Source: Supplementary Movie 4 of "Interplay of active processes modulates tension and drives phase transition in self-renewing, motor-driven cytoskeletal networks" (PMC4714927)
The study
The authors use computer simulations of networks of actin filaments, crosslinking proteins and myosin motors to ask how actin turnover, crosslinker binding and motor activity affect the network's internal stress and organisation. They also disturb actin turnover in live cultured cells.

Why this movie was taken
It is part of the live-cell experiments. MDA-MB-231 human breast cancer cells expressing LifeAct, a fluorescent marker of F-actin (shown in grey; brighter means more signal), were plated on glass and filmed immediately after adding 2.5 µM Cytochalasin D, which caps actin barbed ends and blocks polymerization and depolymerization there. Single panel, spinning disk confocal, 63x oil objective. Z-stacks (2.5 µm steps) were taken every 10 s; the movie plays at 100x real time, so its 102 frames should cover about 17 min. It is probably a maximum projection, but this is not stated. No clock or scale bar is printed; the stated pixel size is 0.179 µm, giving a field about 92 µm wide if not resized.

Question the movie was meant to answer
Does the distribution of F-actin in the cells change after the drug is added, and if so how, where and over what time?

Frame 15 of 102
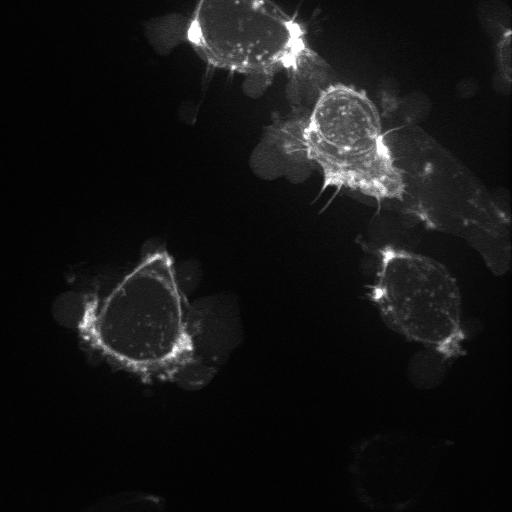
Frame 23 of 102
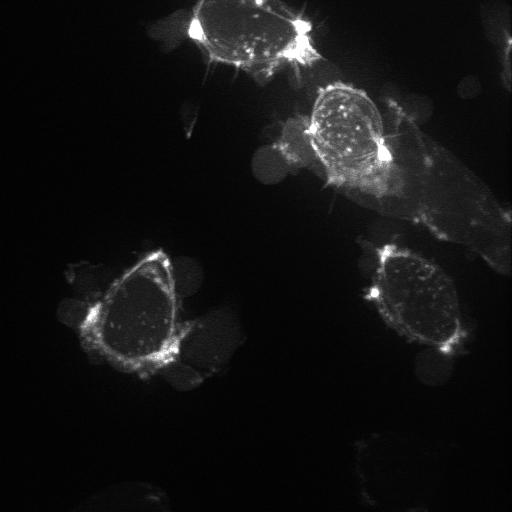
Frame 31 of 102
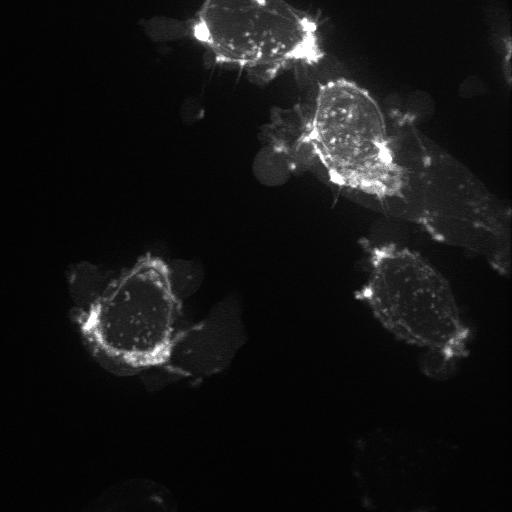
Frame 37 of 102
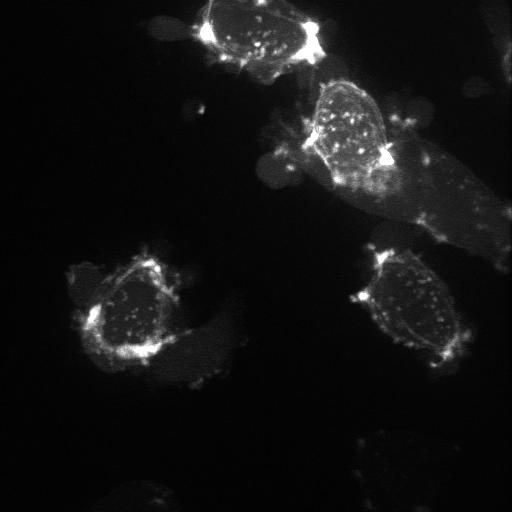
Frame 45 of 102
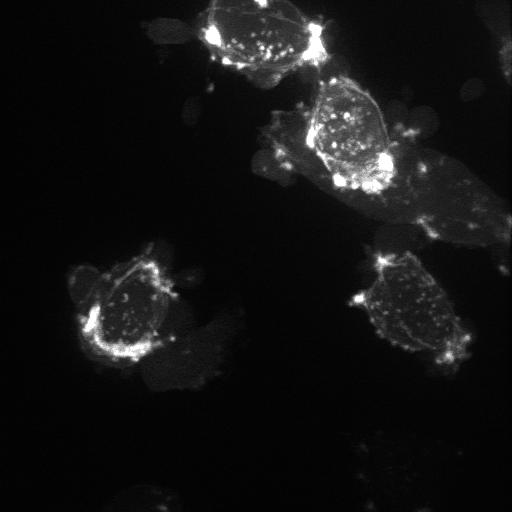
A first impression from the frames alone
The collapsed spike tuft travels away from the small rounded cell instead of being drawn in. Seen: the spikes condense into one focus by about frame 23. The focus then shifts outward, along the direction of the old spikes, by roughly 4 µm by frame 102 if the field is not resized, while the cell margin stays or withdraws, so it ends up looking detached. Notes stressed cell withdrawal; the focus itself also moves. In some late frames a very faint dotted line extends outward from it. Inference: a remnant of the spikes anchored on the glass could be reeling the actin node outward. This resembles the spot beyond the wedge cell's tip, which suggests a shared outcome: actin nodes leaving cells along old fibres. The faint line is almost exactly horizontal, so a camera or display streak from the bright spot cannot be excluded.

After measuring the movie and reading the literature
Two actin knots move outward, off cells
In one movie of cells given cytochalasin D, 2 of 9 followed actin knots, on two different cells, moved about 5 and 8 µm outward and came away from the cell margin beside faint threads, while six stayed within their cells and one was unclear.

Cytochalasin D makes actin condense into foci; the source paper measures how fast. The question here is where one such focus goes, and the claim kept is small: in one movie, 2 of 9 followed foci, on two cells, moved outward off their cells.

What cannot be tested comes first. There is no membrane or adhesion marker, no myosin inhibition, no z-stack, no second movie of drug addition and no untreated movie. Cause and mechanism are therefore open.

On the small rounded cell a tuft of spikes collapses into one node by about frame 23. After a slight inward move it travels 28.6 px (about 5.1 µm) outward between frames 15 and 102, while static remnants move less than 1 px in x. The first reader's account needs correcting: until about frame 45 the margin advances in the same direction, so much of that motion is shared. Separation is later: after frame 51 the node goes 7.4 px further out while the margin retreats about 8 px. Two separate gap measures agree. A dim bridge persists, so severing is not shown.

The same test on all eight foci present at frame 23 found six staying inside their cells, one ambiguous in the last frame, and this one leaving. A ninth, forming later on the wedge cell's tip, travels about 8.5 µm outward until the signal behind it reaches background. Another spot moved the opposite way, into the top cell. Exit is thus a minority fate.

The dotted line ahead of the node is very probably real: it appears only from about frame 45 although the node saturates at frame 8, its dots move differently, and a similarly bright focus casts none. The wedge cell's thread is oblique, so it cannot be a row streak, although the wedge node lies up to 6.6 px beside its extrapolation.

Reeling towards a fixed remnant is not supported. The distance from node to outer dot does not shorten, that dot itself moves outward, and no anchor is seen further out. Sliding along or with a fibre, pull from beyond, and a push from behind remain.

The paper's text does not mention this. Fig. 7g does show, without comment, a cluster apparently off the cell after an hour of drug that is at the margin 300 s after washout. The nearest opened paper reports actin peaks drifting along membrane tubes towards the base; what is left as new is outward movement, in two nodes.

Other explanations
1. Streak, ghost or codec artefact for the dotted line: about 5%. For: nearly horizontal, outer-dot offset near constant (38-40 px), compression blocks around it. Against: absent in f15-42 while the node is already clipped; two dots moving differently; a similarly saturated focus (wedge tip, f102) shows 5-8 grey levels at the same offsets in ±x; the second thread is oblique. Other foci were too crowded for a clean ghost test.
2. Stage drift: <3%.
3. Cell translocation or withdrawal alone: about 15%. It accounts for much of the early motion and about half of the late gap, not for the node's own 7.4 px after f51.
4. Push from behind by a bleb or cytoplasmic flow: about 20%; dim signal persists behind the small cell's node. Not testable without a membrane label.
5. Height change of the node seen in projection: about 10%; not testable here.
6. Motor or membrane-tension transport in a tube: a sub-case of the best explanation, untested.
The percentages overlap where causes can act together.

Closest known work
PMC13578904 (opened): actin in membrane tubes pulled from axons detaches near the tip and local peaks drift TOWARDS the base, independent of myosin II. Same: actin condensations moving along a thin tube. Left as new: motion AWAY from the cell, after cytochalasin D, of 2 nodes.
PMC4714927 (source, opened): the clustering, and Fig. 7g with a cluster apparently off the cell after 1 h of drug. Left: the outward movement itself.
PMC4847871 (opened): cytochalasin B turns actin structures into patches, 70-80% with adhesion proteins. Same: condensation. Differs: no outward travel in the passages read.
PMC2910478 (opened): filopodia, edge retraction and cell-body movement linked. Differs: no drug-made node in the passages read.
PMC6334941 (not opened): theory of solid bodies moving along membrane tethers. PMC9950420, PMC11900186 (not opened): swellings on retraction fibres.

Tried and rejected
Drift: rejected; the step at f97-98 is about 0.6 px. Repeated frames: none. Streak or ghost: onset, dot motion, another saturated focus, second thread. Reeling towards the visible dots: not supported, no shortening. Thread reaching the wedge cell: no signal from about x 248 to 300. Wedge node exactly on its thread: not shown, 0.6-6.6 px offset. Exit as the general fate: rejected, 2 of 9. My first filing said six other foci were tracked; it was seven, and staying inside had not then been measured. Also against: the focus on the left of the top cell moves 13.5 px outward from f61 to f102 but stays inside its body, so outward motion alone is not exit; a spot on a fibre below the top cell moves INTO that cell (f24 to f49). Registration on the two faint bottom cells was too noisy. All ten searches found no report of outward-leaving nodes; the index matches only titles and abstracts of open papers.

